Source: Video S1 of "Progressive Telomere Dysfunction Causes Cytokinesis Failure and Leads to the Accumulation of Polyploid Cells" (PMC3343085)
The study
The authors use cultured human mammary epithelial cells (HMECs) to ask whether telomere dysfunction and chromatin bridges at anaphase are connected to changes in ploidy, and by what route.

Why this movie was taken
It is part of the long-term live imaging of telomerase-immortalised cells (HMEC-hTERT) treated with bleomycin, a DNA-breaking drug used to increase the number of anaphase chromatin bridges. The cells stably express H2B-GFP (green), which labels chromatin. The grey image appears to be transmitted light showing cell outlines; the paper does not describe it. Single panel; a brighter circle highlights the followed cell, a dividing cell selected for its chromatin bridge. Confocal, 60× objective, z-steps of 1.5 µm. The caption gives 3 min between frames and 17.5 h in total, but the methods give 5 min for this cell line and the frame count does not fit 3 min, so the interval is uncertain. A faint clock at top left is hard to read. No scale bar.

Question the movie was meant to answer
What happens over the following hours to a dividing cell that has a chromatin bridge, both to the bridge and to the cell?

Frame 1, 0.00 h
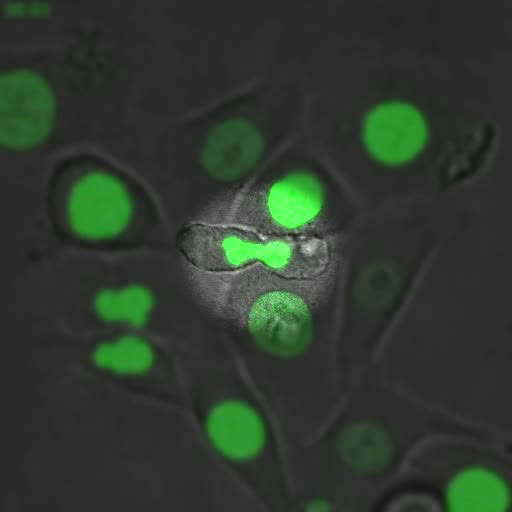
This is a sheet of human mammary epithelial cells kept cycling by telomerase, with H2B-GFP built into their nucleosomes so that chromatin can be followed through division. Normally the anaphase spindle pulls sister chromatids fully apart, and an actomyosin ring then closes through a chromatin-free midzone until abscission separates the daughters. Bleomycin breaks DNA, and misjoined ends can produce chromosomes with two centromeres, which are pulled toward both poles and stretch across the division plane. The experiment asks whether such a bridge breaks, resolves or persists, and whether cytokinesis can finish around it.

The followed cell is in late anaphase or telophase: it has elongated and its cortex is pinched at the middle, so furrowing is under way. Its two chromatin masses are still joined by a broad H2B-GFP band running through the furrow. The masses also lie near the division plane, with much cytoplasm beyond them, which suggests the bridge is holding them back. The band's thickness probably means several chromatids are trapped, although signal saturation may exaggerate it. Two compact, lobed masses nearby look like a recent division with no visible bridge, a useful comparison. Most other neighbours are in interphase, with round nuclei, some showing dark nucleoli; their differing brightness probably reflects H2B-GFP expression level.

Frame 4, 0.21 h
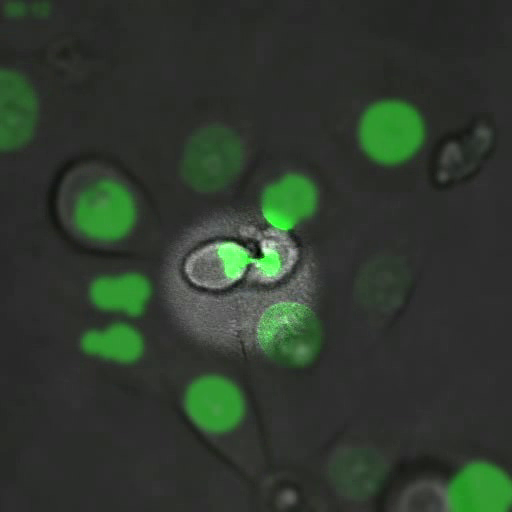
The contractile ring has closed most of the way, and the bridge remains trapped in the furrow. The cortex now pinches the cell into two rounded lobes, while the broad H2B-GFP band has narrowed to a thin strand that still joins the chromatin masses. Most of the narrowing came early, within the first few minutes. The masses did not move apart meanwhile, so spindle pulling alone is unlikely to have thinned the bridge; more likely the ring squeezed the chromatin and some arms slipped back into the masses. Both masses stay close to the furrow, which strengthens the case for a tether.

The cell has also shortened along its division axis, perhaps because the spindle is disassembling under cortical tension, although a focus shift may exaggerate the rounding. Deep ingression does not show that abscission has occurred: a cytoplasmic connection probably persists around the strand. The neighbouring pair remains separate, with no visible bridge.

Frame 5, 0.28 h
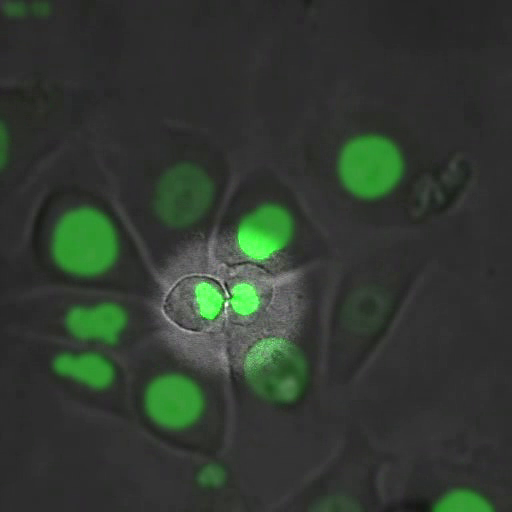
The followed cell is leaving mitosis with its daughters still pressed together, and the bridge is now so thin that its continuity is uncertain. Membrane forms a sharp partition between them, with a small gap where the two chromatin masses point toward each other. The distinct H2B-GFP strand has shrunk to these short tips, either because it broke or because it thinned below detection. The tips meeting at the gap favour a remaining thread in a narrow cytoplasmic canal, so neither bridge breakage nor abscission is established.

The masses are fuller and rounder, especially the smaller one, as expected if chromatin is decondensing and nuclear envelopes are reforming. One daughter's outline is fainter and less rounded, probably because it is re-spreading onto the substrate. Both nuclei remain beside the partition, consistent with tethering.

The field and focus shifted, and one neighbouring nucleus moved far relative to the others, so more time may have passed than the label suggests.

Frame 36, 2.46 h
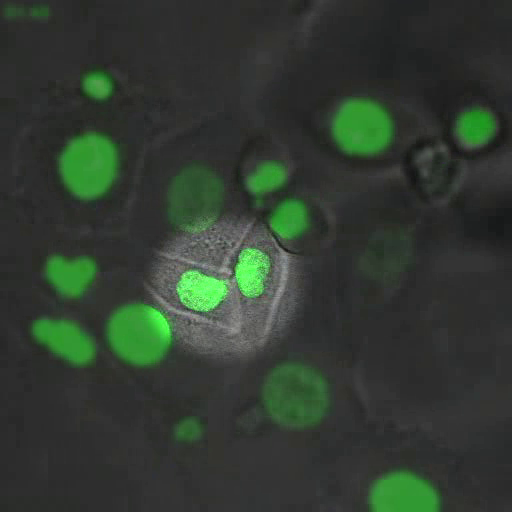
The daughters have re-entered interphase as two neighbouring epithelial cells, still closely joined. Both stayed rounded for the first part of the interval, then flattened, and their curved outlines became straight junction-like borders, as expected when adhesions rebuild and cortical tension falls. Their nuclei are larger and grainier, consistent with chromatin decondensing and nuclei growing by import.

No H2B-GFP strand is visible, but the left nucleus tapers toward the partition and the other lies against its far side. A thread below detection could be holding them there, though close packing could too, so bridge breakage and abscission remain unproven.

An adjacent interphase cell rounded up, aligned its chromosomes, divided and furrowed, so cells here can still enter and exit mitosis under bleomycin. A small H2B-GFP piece between its daughters may be a bridge remnant or lagging chromatin.

The lobed pair I took for a recent division has barely changed shape, so it is probably interphase and a weak comparison. The faint clock seems to read about 1:45, suggesting less time has passed than the label says.

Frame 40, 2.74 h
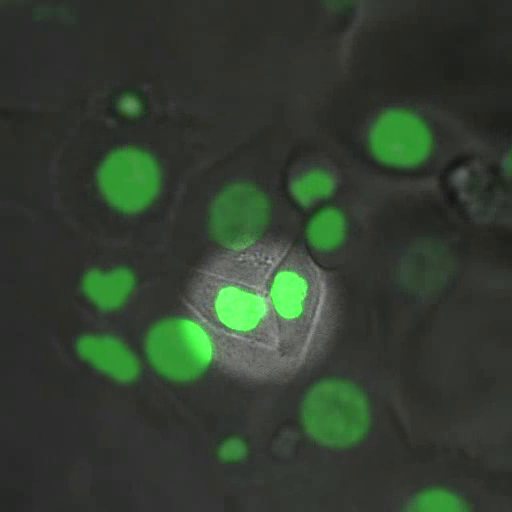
The daughters are holding steady in early interphase, without separating or merging. Their straight borders and the partition persist, and both nuclei stay pressed close to it, the left one still with a blunt taper facing its sister. No H2B-GFP thread appears between them even though the signal brightened, so any remaining bridge must be very thin. This short interval cannot distinguish tethering from simple crowding, or show whether abscission is complete.

The graininess I took for decondensing chromatin vanished in one frame as nuclei across the field brightened, so it was probably detector noise, and saturation now hides chromatin texture.

In the neighbouring division, the small H2B-GFP piece between the sisters disappeared at that same step. The upper nucleus then had a short projection and a concave side toward its sister, so the piece may have been drawn into that nucleus, although moving out of focus is equally possible. The lower nucleus became rounder, as expected during nuclear reassembly.

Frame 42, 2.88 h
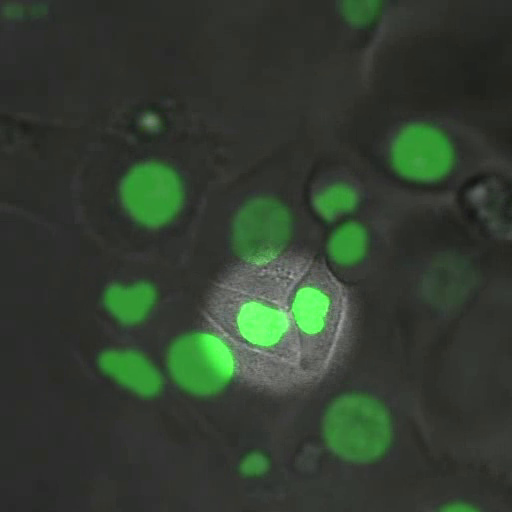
The followed pair shows no visible progress beyond early interphase. The daughters keep their borders and partition, and the left nucleus still points its blunt taper at the partition, with the sister nucleus close on the other side. The whole field drifts together, so neither daughter migrates relative to its neighbours.

The taper and the sister's lobed outline are stable from frame to frame, so they are real nuclear shapes rather than flicker. A nucleus that reformed around trapped chromatin could keep such a point, but pressure from the neighbouring cell could also mould it. No H2B-GFP thread is visible across the partition, so a very thin bridge and a broken one remain equally possible.

In the neighbouring division, the upper nucleus keeps its concave side and short projection, and the small chromatin piece has not reappeared. That fits incorporation into the nucleus, but does not rule out loss of focus.

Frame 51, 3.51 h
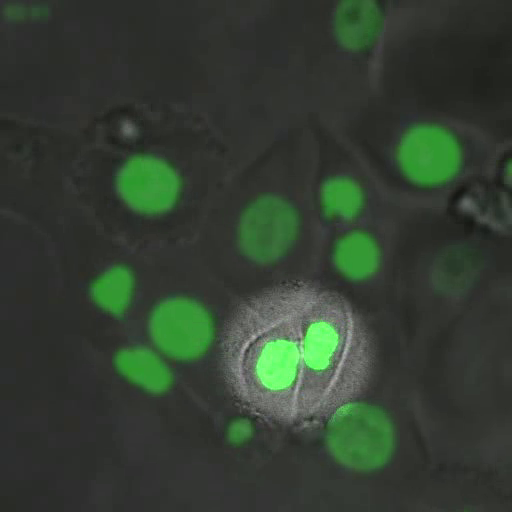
The daughters are moving through the sheet as a unit. Both nuclei have shifted away from the dimmer nucleus above them, while the large nucleus beside them has moved the opposite way, so this is real rearrangement rather than field drift. The left daughter's straight borders have become a rounded arc, probably because its edge is being remodelled as it moves, though a focus change may contribute. The partition persists, so the daughters have not visibly merged.

The left nucleus has lost much of its taper and rounded up, which weakens the case for strong pulling on it. Yet the sisters remain as close as before, across a small pale spot on the partition that could be a midbody remnant or just membrane. No clear H2B-GFP thread crosses it.

The neighbouring division now offers a better comparison: its daughters have flattened and their nuclei have enlarged and moved apart, although the upper one keeps its notch. That contrast fits a lingering link in the followed pair, but adhesion or crowding could also hold them.

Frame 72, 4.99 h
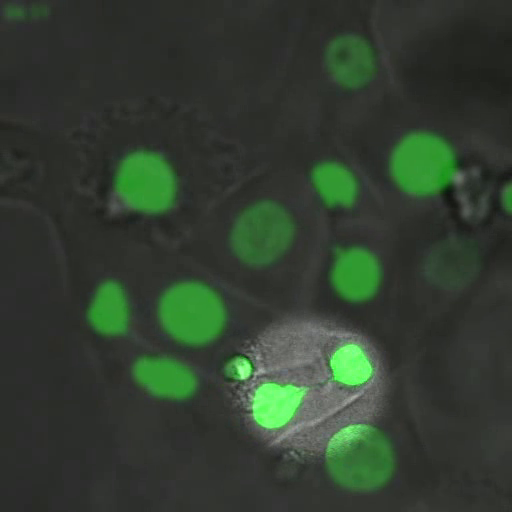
The daughters' nuclei have moved apart and revealed that the chromatin bridge never fully broke. As they separated, both changed from rounded to teardrop shapes whose points face each other, and a fine strand, faintly H2B-GFP-positive in places, now runs between the tips. The points grew as the gap widened, and separation then nearly stopped, as expected if trapped chromatin pulls on each nuclear envelope while cell spreading or motility pulls the other way. My reading at 3.51 h, that rounding weakened the tether, probably reflected slack.

The partition was still clear beside the right nucleus midway through, but it has since faded, leaving cytoplasm that looks continuous around the strand. The furrow may be regressing, which would leave one binucleate cell, but flattened or overlapping membranes could look similar, so fusion is not established.

In the neighbouring division, the lower nucleus now projects toward its notched sister, so that pair may have had a bridge too and is a poor bridge-free comparison.

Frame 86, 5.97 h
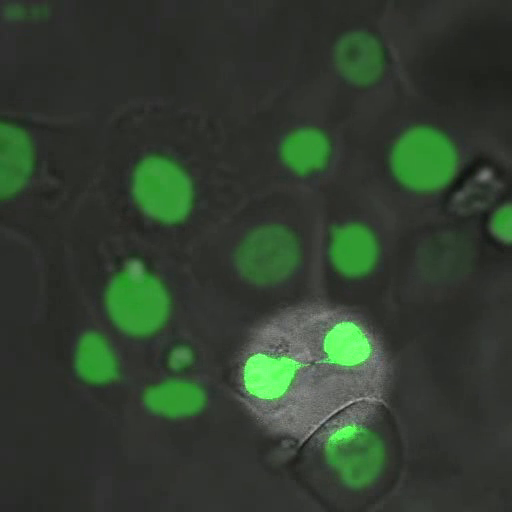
The chromatin bridge is now plainly persistent: it has joined the two nuclei for about another hour without snapping. Both nuclei keep teardrop points drawn into one fine strand, clearer in H2B-GFP than before, and the distance between them has barely changed. A tether under tension would do this, although a stable cell shape could too. A dark spot midway along the strand may be a midbody remnant or a residual constriction.

My suggestion that the partition had faded was premature, because a membrane line reappeared beside the right nucleus before disappearing again. No border now visibly separates the nuclei, which fits furrow regression toward a binucleate cell. However, the daughters' lower border vanished too as the neighbour below rounded up, so altered contacts or focus could explain the loss.

That neighbour's chromatin has become patchy and lobed, probably marking mitotic entry. The other sister pair has moved further apart, with notch and projection retained but no visible strand.

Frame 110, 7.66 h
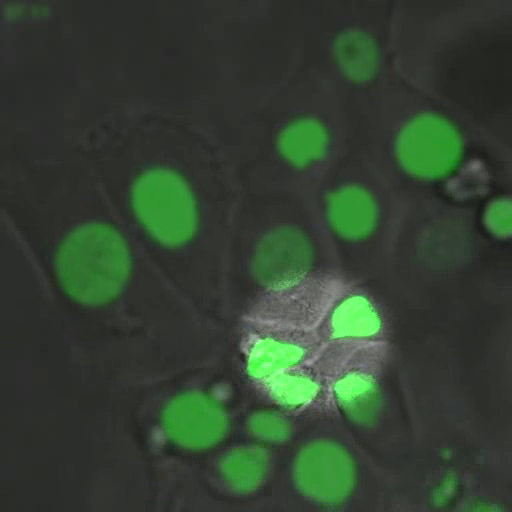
The chromatin bridge has lost its visible strand, probably by breaking or thinning beyond detection. The H2B-GFP strand faded over the first half hour and then disappeared, and the points on both nuclei became blunter, as expected when tension is released. The nuclei did not spring apart, however, and the right one later regained a corner facing its sister, so a very thin tether remains possible. Granular material that drifted over the left nucleus and its tip soon after the loss may also have hidden some of it.

Curved borders have reappeared and pinch toward each other between the nuclei, leaving what looks like a narrow neck of cytoplasm. This weakens my furrow-regression reading: the daughters may have stayed separate cells joined by a canal, whose walls were hidden while the cells lay flat or overlapped.

The neighbour below did enter mitosis: it aligned a metaphase plate, then divided and furrowed quickly. H2B-GFP stayed continuous across its closing furrow for roughly half an hour, first as a broad waist and then as two tips meeting at the partition, before a clear gap opened. That is a second chromatin bridge, although saturation may exaggerate its width. Those daughters have since re-spread, and one now crowds the followed left nucleus, probably helping to deform it.

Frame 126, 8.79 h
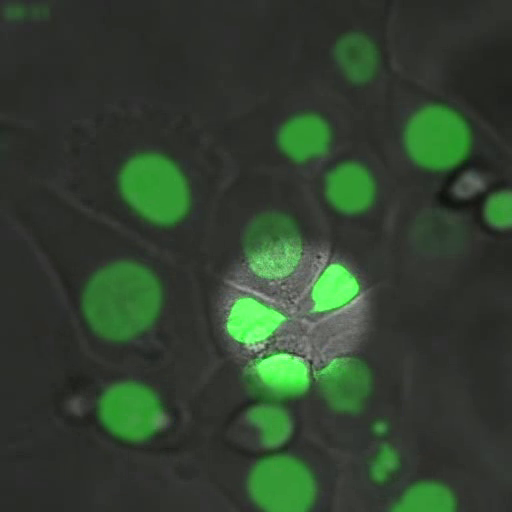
The chromatin bridge still appears to link the daughters, although any remaining thread is too thin for H2B-GFP to show. The left nucleus has kept and sharpened its point toward the neck, while the right one now has a small beak facing it. The neighbour's daughter no longer touches the left nucleus, so my suggestion at 7.66 h that its crowding helped shape that nucleus now looks weak. A residual tether fits better, although a shape set earlier could also persist.

The pair moved together toward the dim nucleus above, with almost no change in spacing. Their borders still converge on the narrow gap between the nuclear tips, consistent with two cells joined by a cytoplasmic canal. Neither abscission nor furrow regression is visible.

Below them, the bright lobed pair present since the start has migrated in. One of its nuclei slid across the neighbour's left daughter, which is left as a dim nucleus partly hidden beneath it, and now lies under the followed left sister. The other stayed behind in a rounded cell with a crescent-shaped nucleus, which a large vacuole or an engulfed body may be indenting. The crossing itself is blurred, but the pair's much stronger H2B-GFP distinguishes its nuclei from the neighbour's dimmer daughters.

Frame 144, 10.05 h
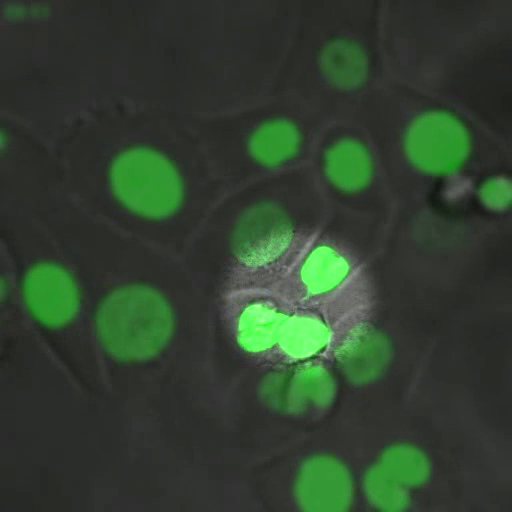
The bridge is probably still under tension, because the right nucleus is being drawn out toward the neck. Its small beak lengthened into a narrow H2B-GFP stalk, mostly in the second half of the interval, while its body moved away from the neck and no nucleus pressed on that side. Trapped chromatin pulling on the envelope explains this better than a shape left from earlier. No strand is visible beyond the stalk, so a broken, recoiling bridge remains possible, although recoil should shorten the stalk.

The bright lobed-pair nucleus moved up beside the left nucleus, whose point became blunted or hidden as the two overlapped. These are probably stacked cells, not fused nuclei. Crowding, which I discounted at 8.79 h, therefore matters again for that nucleus. The followed sisters' spacing barely changed, and borders still converge near the neck, with no clear abscission or furrow regression.

The crescent nucleus kept its indentation while it slid over the neighbour's dim left daughter, so whatever shapes it is lasting. In the earlier sister pair, the upper nucleus rounded up but the two moved only slightly apart, to about 1.7 nuclear diameters. They are still closer than at 5.97 h, when they were about 2.4 apart, so their positions say little about whether a link remains.

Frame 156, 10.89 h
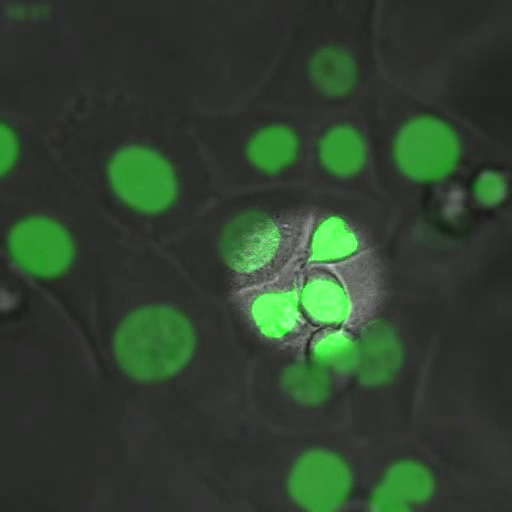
The bridge probably still tethers the sisters, because both nuclei are now drawn toward the same neck. As the left nucleus and the bright lobed-pair nucleus came apart, a thin H2B-GFP spike emerged on the left nucleus, pointing toward its sister. The right nucleus moved farther from the neck and its stalk broadened into a teardrop, as if the envelope were being pulled out from a fixed point. Spacing increased only slightly. Grey structure spans the short gap between the tips, but no continuous H2B-GFP does, so retained points after breakage remain possible.

The lobed-pair nucleus, now clearly outlined by its own dark, rounded border, sits wedged between the sisters. That confirms stacking rather than nuclear fusion and may bend the connecting neck, though compression could also shape the left nucleus.

The crescent nucleus, the other member of the lobed pair, moved off the dim nucleus it had been covering, which is the neighbour's left daughter. Its indentation was present before that overlap and lasted through most of this interval, so the dent belongs to the nucleus and is not an effect of stacking.

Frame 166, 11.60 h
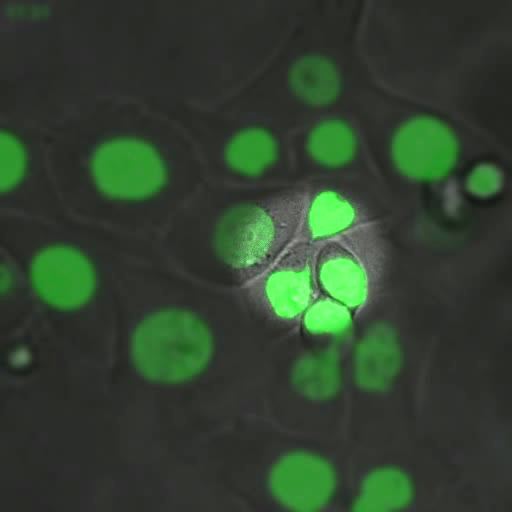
The tether appears to be holding: the sister nuclei moved about a nuclear radius through the sheet together, and the distance between them hardly changed. Both kept their points aimed at the neck, and the left nucleus now has a sharper spike with a concave shoulder, as expected if trapped chromatin pulls on one spot of its envelope. Midway through, faint specks of H2B-GFP seemed to extend into the short gap, but no continuous strand persisted, so a broken bridge with retained tips is still possible.

The bright lobed-pair nucleus between them travelled with them, and its cell lengthened into a wedge reaching up between the sisters. Its partner, the second bright nucleus below, pulled largely clear of the neighbour's dim right daughter and pressed in behind. This crowding may carry the whole cluster along and mould the left nucleus, whose spike lies flat against the wedge, so shared movement alone does not prove tethering. Borders still converge at the neck, with no visible abscission or furrow regression.

The neighbour's two dim daughters now lie side by side below the cluster, the left one beginning to taper upward.

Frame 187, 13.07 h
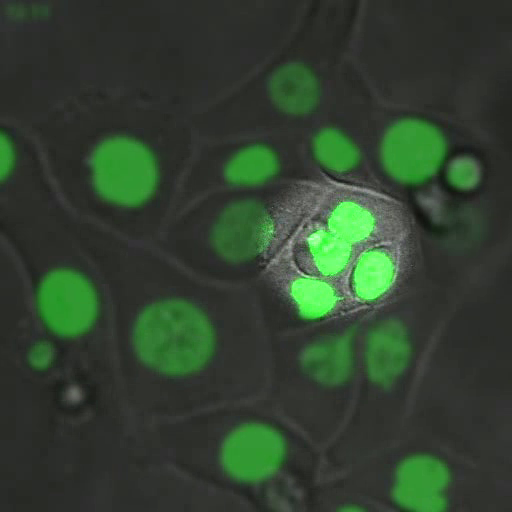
The sister nuclei have come together and the cytoplasm between them looks undivided, so the daughters are probably becoming, or already are, one binucleate cell. Early on, a thin, speckled H2B-GFP thread briefly spanned the gap between their tips, the best sign in hours that the bridge had persisted. The nuclei then closed steadily, their points shrinking until they touched or overlapped. Nuclei released from stretch would round up this way as the bridge slackened or retracted, and in a shared cytoplasm cytoskeletal forces could centre both.

The borders that converged at the neck have disappeared, while the wedge cell kept its own clear outline. This revives the furrow regression I doubted at 7.66 h, although a rounded rim still cups the outer side of the left sister, so overlapping daughters could yet hide a membrane. The touching nuclei remain distinct lobes, so nuclear fusion is not shown.

The second bright nucleus slid away beneath the left sister and now carries a small spike toward the wedge nucleus. These two are the lobed pair present since the start; if they are sisters, which I could not see, the spike may mark a bridge formed before filming. The neighbour's daughters are the two dim nuclei below. The left one is drawn into a spike that runs along a border separating the two cells, which fits a remnant of its bridge in a pair that still has a membrane between its daughters.

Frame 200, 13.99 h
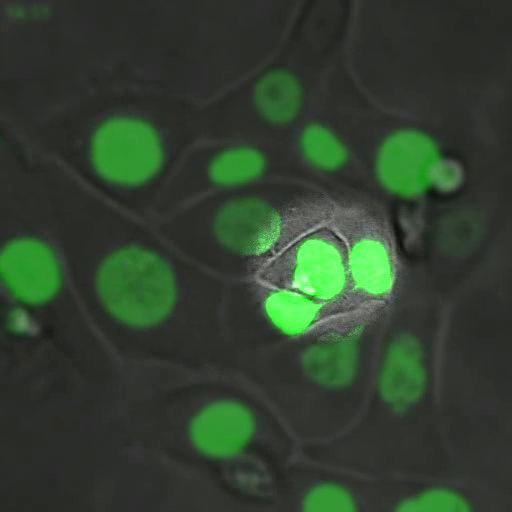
The daughters now behave as one binucleate cell, the strongest evidence so far that cytokinesis failed after the bridge formed. A single sharp border came to enclose both sister nuclei and then drew into an angular outline that moved as a unit, with no membrane visible between them. Two tightly overlapping daughters are not fully excluded, but they would be unlikely to share one continuous outline. When the furrow regressed remains uncertain, because flattened membranes hid it for hours.

The nuclei slid over each other and now project as one oval with a shallow notch, smaller than the two nuclei side by side. That fits stacking in a contracting cell rather than nuclear fusion. A pale, granular patch over the mass is refractile cell material, already lying on the left sister at 13.07 h, and does not report extra chromatin. The nuclear points are no longer visible, so the bridge may have slackened, retracted or been hidden.

The second pair looks increasingly tethered: the lower nucleus keeps its spike, and the wedge nucleus now has a small corner facing it beneath the followed cell. The wedge cell's separate outline has faded, so this pair may also share cytoplasm, although overlap obscures the border.

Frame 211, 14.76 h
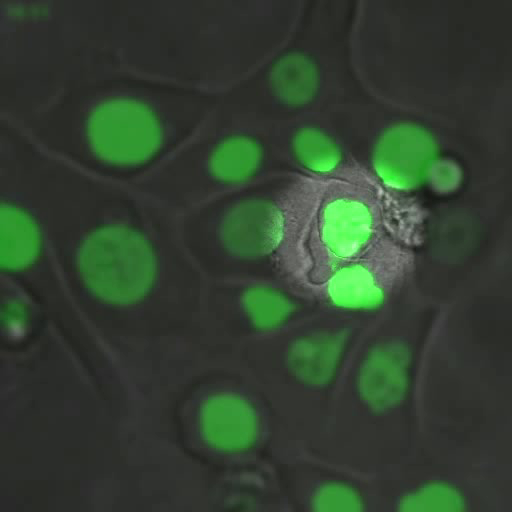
The binucleate cell is rounding up, with both sister nuclei still together inside it. For the first 20 minutes it kept its triangular spread, then its margin pulled in quickly to a smooth, sharp rim close around the nuclei. Such a rapid retraction means lost adhesion and higher cortical tension, which could be early mitotic rounding or a contractile detachment. The nuclei still overlap as one lumpy mass, without resolved condensed chromosomes or a metaphase plate, so mitotic entry is only a possibility. By the end a sinuous lobe trails on one side, and no membrane visibly divides the nuclei. A faint H2B-GFP patch just beneath them could be bridge chromatin or another nucleus out of focus.

The second pair supplies clearer evidence of tethering. As the wedge nucleus swung beneath the followed cell, its corner and the lower nucleus's spike kept facing each other, briefly with a fine line between them, while their spacing barely changed. No continuous H2B-GFP strand is resolved.

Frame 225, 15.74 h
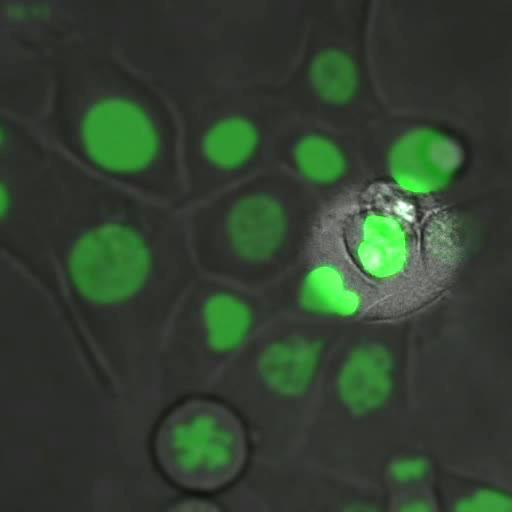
The binucleate cell stays compact for the whole interval but does not enter mitosis, so the sudden rounding at 14.76 h now looks more like detachment or contraction. Its trailing lobe was pulled in within minutes, leaving a smooth rim. The two H2B-GFP nuclei slid from near-complete overlap into a waisted, two-lobed mass, without condensed chromosomes or a visible membrane between them, so they remain overlapping nuclei and fusion is not shown. The faint H2B-GFP patch beneath them vanished and is no evidence of a bridge.

A lower neighbour does show true mitotic entry: it rounded up, then its chromatin condensed into a cross that lasted over half an hour by the labels without anaphase. Four arms suggest a multipolar spindle, probably from extra centrosomes, as an earlier cytokinesis failure could supply, though I cannot see this cell's history. Another cell at the edge reached anaphase or telophase.

In the second pair, the lower nucleus lost its spike and rounded up as spacing grew, while the wedge nucleus's bud pointed away. Their tether has probably released, or was weaker than I argued.

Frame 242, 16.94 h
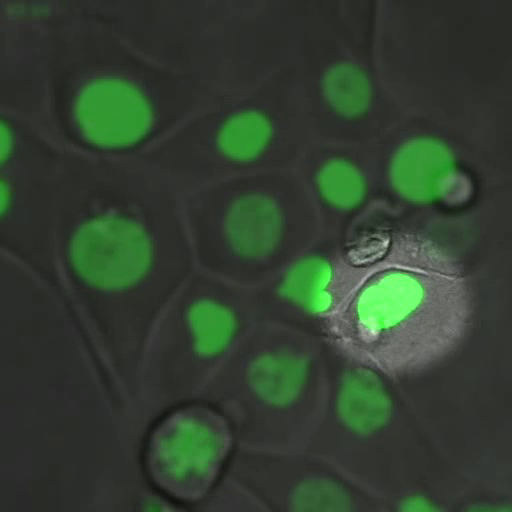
The binucleate cell is re-spreading in interphase, so the compaction at 14.76 h was a temporary contraction rather than mitotic entry. Its tight rim opened into a long arched border as the cell slid away from a granular body beside it. That body stayed behind, separate and without clear H2B-GFP, so it is probably debris or a shed fragment.

The sister nuclei lost their waist in the first half hour, then flattened into one smooth oval. Closer stacking in a shared cytoplasm would do this, and so would nuclear fusion; the saturated H2B-GFP hides any boundary. Still no membrane divides them and no bridge is visible, which fits failed cytokinesis leaving both chromosome sets in one cell.

The lower mitotic neighbour held its four-armed chromatin for another hour, consistent with checkpoint arrest. Only at the end did the arms become ragged and the cell lose its circular outline: this could be multipolar anaphase, mitotic slippage or plate rotation, since no separated chromatin masses are visible.

